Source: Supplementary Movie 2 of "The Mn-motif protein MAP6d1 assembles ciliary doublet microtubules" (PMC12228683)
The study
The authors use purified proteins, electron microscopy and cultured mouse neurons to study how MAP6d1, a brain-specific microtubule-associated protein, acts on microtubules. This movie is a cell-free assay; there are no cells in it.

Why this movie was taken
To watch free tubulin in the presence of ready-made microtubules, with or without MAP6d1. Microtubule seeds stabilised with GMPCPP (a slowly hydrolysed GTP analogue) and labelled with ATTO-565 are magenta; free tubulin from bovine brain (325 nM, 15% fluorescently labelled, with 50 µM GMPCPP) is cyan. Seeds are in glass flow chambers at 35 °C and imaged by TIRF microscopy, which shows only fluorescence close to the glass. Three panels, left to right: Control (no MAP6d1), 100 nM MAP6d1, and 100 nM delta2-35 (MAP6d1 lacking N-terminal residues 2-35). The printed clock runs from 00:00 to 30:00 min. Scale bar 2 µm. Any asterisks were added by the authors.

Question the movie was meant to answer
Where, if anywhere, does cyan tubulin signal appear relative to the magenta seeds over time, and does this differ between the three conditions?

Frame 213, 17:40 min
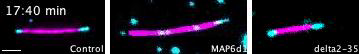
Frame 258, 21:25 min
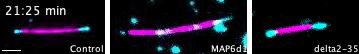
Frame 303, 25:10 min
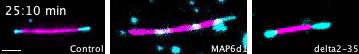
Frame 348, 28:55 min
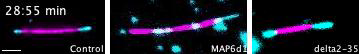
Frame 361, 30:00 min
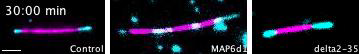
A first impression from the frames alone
Shaft patches appear to hold as much free tubulin per length as the new tip lattice, or more. The tip extension should be built entirely from the labelled free-tubulin pool, so it acts as an internal standard for one full wall. In the later frames this extension looks thin and dim, while the shaft patches are near-white across the seed width, implying strong tubulin signal there. If linear intensity confirms this, filling small holes in one wall cannot explain the patches, because a repaired stretch should hold at most one wall's worth of free tubulin. Possible causes are extra protofilaments or sheets outside the wall, luminal tubulin, new microtubules growing alongside, repair of several bundled microtubules, or tubulin clustered by MAP6d1. The comparison is by eye on a clipped overlay, and the extension may be dim only because it tilts away from the glass or is incomplete.

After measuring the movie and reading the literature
Side patches reach the brightness of new tips
On the single MAP6d1 microtubule shown (1 of 1), patches of free tubulin along the side start dimmer than the newly grown end and finish about as bright or up to 1.5 times brighter per length in display units, but uncalibrated display settings and unknown height above the glass mean this does not show that they hold more than the partial second tube the authors propose.

First, what cannot be tested: the movie is a display-scaled, compressed overlay of one MAP6d1 seed, without raw intensities or height. Any statement about tubulin amount is therefore conditional.

A microtubule extending in labelled tubulin should carry one full wall of label at its new tip, so the tip can act as a ruler for tubulin gathered along the shaft. The first reader proposed that the shaft patches match or exceed this ruler from frame 196.

In the green channel this is true only late. At frames 196-230, 0 of 3 patch lobes exceeds the nearest tip lattice (0.8-0.9). By frames 291-361, 3 of 3 lobes are at or above the mid-extension (1.58, 1.10, 1.53) and whole patches reach 1.2-1.3. Clipping understates the patches. But a hidden black offset lowers the cores to 1.15, and a display gamma of 0.6 to 0.8-1.1. Against the proximal extension, whole patches are about 1.0. The extension also wobbles more than the patches and dims with distance, so it may lie higher in the TIRF field.

The rise is local: a nearby glass spot stays flat and patches do not change together. Patch 1 core holds a plateau for about 110 frames and then doubles, but this is clear in 1 of 3 lobes. Likewise, a marked one-sided skirt at the end is found in 1 of 3 lobes; the other two are no more lopsided than the extension or a glass spot. These counts weaken any general claim of clustered tubulin.

The control shaft shows no patch and the delta2-35 shaft one weak off-axis cloud. A second MAP6d1 seed in Fig. 3c looks similar but was not measured.

The source paper already concludes that tubulin is recruited outside the wall to begin a B-tubule, with doublets by electron microscopy (model in Fig. 6). Rejecting hole repair is therefore not new. The amount is not reported in what I read. Its B-tubules have 7-11 protofilaments on 14-protofilament tubes, predicting 0.5-0.8 of a tip. Early patches fit; late ones do not at face value.

My preferred reading (about 45%) is one B-tubule plus measurement bias of at least 1.5-fold for whole patches and about two-fold for the cores. Extra layered or clustered tubulin comes next (about 35%); TPX2 gives a precedent for a bound protein condensing tubulin on GMPCPP microtubules. What is seen is the crossover in display brightness on one seed; cause and structure are untested. Raw, height-sensitive imaging of many seeds would decide.

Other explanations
1. More tubulin than one B-tubule: layers, clusters or extra protofilaments added to one side. About 35%. For: late ratios in 3 of 3 lobes; strong one-sided skirt in patch 1 core; tubulin blobs common in the panel, one landing on the seed end at frame 229. Against: late skirt in only 1 of 3 lobes; ratio depends on display mapping; the authors saw only one B-tubule hook in vitro.
2. Seed is a bundle, each member gaining a B-tubule. About 10%. Red is saturated, so thickness is uninformative; apparent width falls from about 6 to 5 px, as bleaching would give.
3. New microtubule nucleated from the shaft and growing alongside. About 7%. For: patch 1 is 1.7 µm long at the end. Against: no resolved branch.
4. Repair within one wall. About 2%. Micrometre-long repair stretches exist elsewhere. Against: a repaired stretch cannot exceed one wall; however, only the uncalibrated ratio and the authors' EM exclude it here.
5. Two luminal protofilaments alone. About 1%. Too little (2/14), and attributed by the authors to co-polymerisation.
6. Bleed-through or global focus change: rejected (bare seed flat at 85-120).

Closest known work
Nearest: PMC12228683 (source, opened): same seed and assay, recruitment outside the wall and doublets by EM. Left as new: only the time course of patch/tip ratio on one seed, and that it ends above the value for one B-tubule in display units.
PMC10284871 (TPX2, passages opened): a microtubule-binding protein makes soluble tubulin co-condense on GMPCPP microtubules. Differs: another protein, condensate rather than doublet; no tip standard in passages read.
PMC7280784 (CLASP2, passages opened): tubulin intensity at damaged sites rises to a plateau. Differs: laser damage, repair within one wall.
PMC7611741 (motor damage, passages opened): micrometre-long free-tubulin stretches along shafts. Differs: replacement within the wall.
PMC9239687 (CAMSAP2 co-condensates, abstract only): tubulin clustering by a MAP.

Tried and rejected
My first reading, that late excess lies in a one-sided skirt on all patches: after centring each profile on itself, only 1 of 3 lobes is more lopsided than the extension at the end, and lopsidedness was already present at frames 121-150. Stepwise growth as a general feature: clear in 1 of 3 lobes. Centroid shift as proof of a B-tubule: the extension shows half of it. Bleed-through and global focus change. Saturation as the source of the excess (it lowers patches). Seed red as a height gauge or bundle test: saturated. Minus-end stub as a second standard: too short. Proximal extension after frame 229: contaminated by a blob.

